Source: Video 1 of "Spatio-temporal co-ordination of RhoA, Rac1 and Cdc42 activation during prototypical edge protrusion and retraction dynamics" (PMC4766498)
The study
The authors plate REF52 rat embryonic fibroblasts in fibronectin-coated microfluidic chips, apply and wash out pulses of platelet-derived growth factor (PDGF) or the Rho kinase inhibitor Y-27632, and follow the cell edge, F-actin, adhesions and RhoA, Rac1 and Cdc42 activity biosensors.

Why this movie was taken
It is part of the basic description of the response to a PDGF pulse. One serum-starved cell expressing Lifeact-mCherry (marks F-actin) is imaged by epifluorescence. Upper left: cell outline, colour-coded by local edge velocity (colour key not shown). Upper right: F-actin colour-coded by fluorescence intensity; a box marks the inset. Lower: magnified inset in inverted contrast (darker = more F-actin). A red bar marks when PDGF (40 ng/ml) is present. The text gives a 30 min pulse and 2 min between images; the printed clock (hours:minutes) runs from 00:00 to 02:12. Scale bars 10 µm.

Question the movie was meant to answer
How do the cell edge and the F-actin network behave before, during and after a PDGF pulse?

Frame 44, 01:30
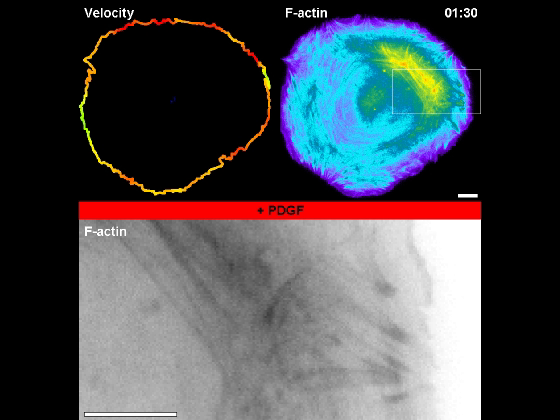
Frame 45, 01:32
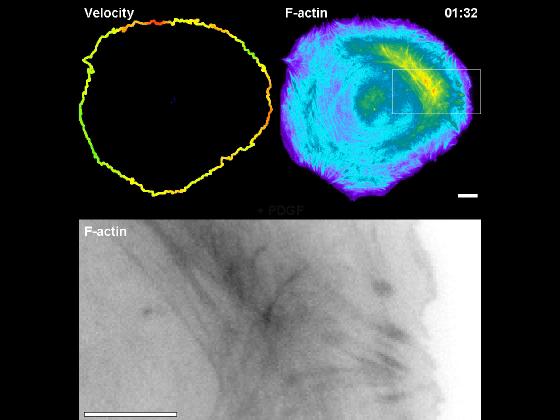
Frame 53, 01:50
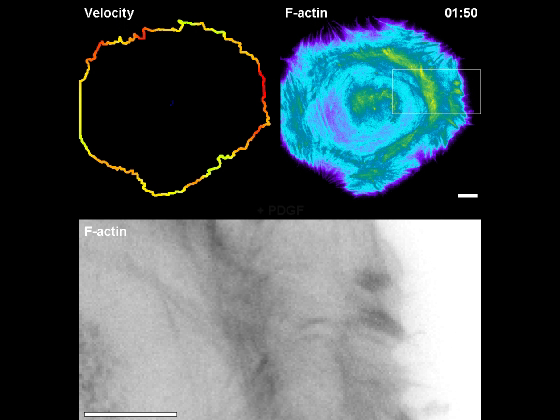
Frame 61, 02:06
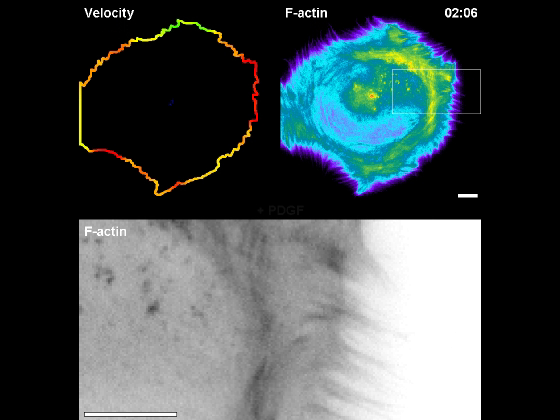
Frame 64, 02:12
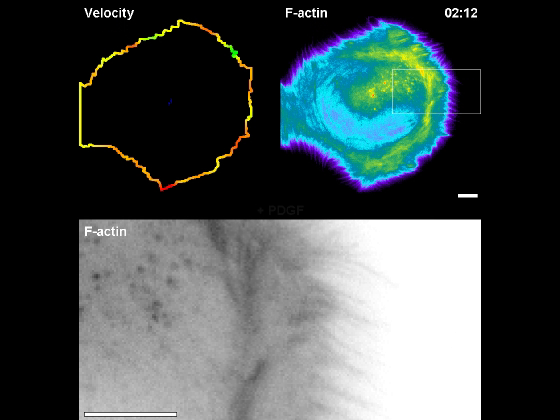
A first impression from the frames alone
Outward-travelling front of F-actin puncta ends at the arc, which brightens on arrival. Frames: about 18 min after the PDGF mark disappears, puncta appear near the centre (01:50). They form a curved cloud further out (01:54-01:56), reach the arc by 02:00 and are sparse by 02:04. The arc is brighter at 02:00-02:04 than at 01:54. Travel is against the usual retrograde flow of peripheral actin. The puncta appear successively, so this is more likely a wave of assembly than transport. Inference: an excitable actin wave, or actin assembling on endosomes or clathrin structures, might deliver or nucleate filaments for the contractile arc. The background mentions nothing like this.

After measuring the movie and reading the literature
Wave of actin dots spreads outward in fibroblast
In one fibroblast, about twenty minutes after a growth factor was washed away, a curved front of tiny actin dots swept outward at about 1.6 micrometres per minute and faded at a band of actin fibres, where the signal rose as it arrived.

What is untested comes first: no marker, depth information or repeat is available, so cause, mechanism and any role in building the arc cannot be decided. The front occurs once, in 1 of 6 cells, and in 0 of 3 other PDGF cells, one of them only partly in view.

What is seen is solid. About 16 min after the PDGF mark disappears, small actin dots appear between the nucleus and the peripheral arc and form a curved band that moves outward for about 10 min at 1.5-1.6 µm/min in three sectors of the same front, against the inward drift of nearby bundles. It occupies one flank. A narrow, sloped, one-sided streak is not what focus or display changes produce.

Do dots travel or succeed one another? A pattern carried outward should match itself at the front's displacement. In none of five frame pairs does it do so clearly above a mirror-image null (0.12-0.34 against 0.15-0.39). The same test recovers artificial transport at 0.58 or more when 60% of dots survive. Rigid transport of most dots is thus excluded, independent vesicle motion is not. Persistence in place is also near chance at the front, which weakens the earlier zero-shift evidence. Rapid local turnover is the simplest reading, in line with the first reader's view of successive assembly.

At the arc, signal rises at frame 58 in lower rows and frame 59 in upper rows, as the front reaches each, and falls within a frame or so. This rise is real but brief, and overlying dots would give it. A sector without an evident front also rises, so the arc effect is not specific enough to support delivery of filaments.

PDGF removal as a trigger has no support. Actin clusters before PDGF wander and are not a second wave.

The source paper plots the event without naming it: Fig. 1D's kymograph from this cell contains it, and the 02:06 still shows leftover dots. Figs 2, 4, 6, S1 and S2, now viewed, show no such front.

The nearest known behaviour is the ventral F-actin wave, which moves as spots and wavefronts at 1.61 ± 1.06 µm/min on fibronectin. Sequential actin assembly on mitochondria is the main rival. I judge this a new case of a known kind, with one modest new feature, the dotted front fading at the arc, in a single cell.

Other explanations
1) Sequential actin assembly on organelles (mitochondria, endosomes), 28%. For: starts near the nucleus; 3-5 min assembly moving to adjacent groups is published for mitochondria. Against: round dots, radial travel. No marker, so not separable.
2) Clathrin/F-BAR or podosome-like dots recruited by a cortical wave, 9%. Podosomes are reported in REF52 after SM22 loss (abstract). No marker.
3) Outward transport of vesicles, 6%. Rigid transport of most dots excluded; independent motion is not, at 2 min intervals.
4) Focus, tilt or display change, 2%. Flicker occurs, mainly frames 33-45, but has no slope; sharpness changes little and gradually over frames 52-60 (4.1-5.1); far sectors are flat.
5) Circular dorsal ruffle, under 1%: a continuous ridge would be expected.
For the arc rise alone: dots and blur overlying the arc, or contraction, explain it as well as filament delivery does.

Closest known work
Nearest opened: PMC3206032, ventral F-actin waves in U2OS, B16 and, infrequently, primary mouse fibroblasts: similar speed, spots and wavefronts, fibronectin, epifluorescence-visible. Left as new: a front made of many 0.5 µm dots in a REF52 cell, starting by the nucleus and fading at the contractile arc during retraction; n = 1. PMC5056443 (opened), actin cycling through mitochondrial groups: same sequential 3-5 min assembly; differs in mitochondrial rings and cycling round the cell. Abstract only: PMC11378572 (mast cell cortical actin waves), PMC3280177 (REF52 podosomes), PMC4714978 (arcs as stress fibre precursors). Searches in checks found no wave feeding an arc.

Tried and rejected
Dot counting with one threshold: arc texture and noise dominate (60-116 detections in every frame), not used. Raw punctate-energy kymograph: replaced by temporal-median subtraction. Dot persistence fractions: barely above random early in the front, small numbers. A check shift test: confounded by fixed arc texture; replaced by the polar test with mirror null and synthetic transport. Pre-PDGF clusters as an earlier wave: dropped, the blob track wanders. Polar kymographs of S6 and S7: mostly inward bands or flicker; one broad outward band in one quadrant of S6 (frames 31-38), not seen as dots, not counted but not explained. Bright clusters at one edge of S6 in frames 40-44: different place and form.

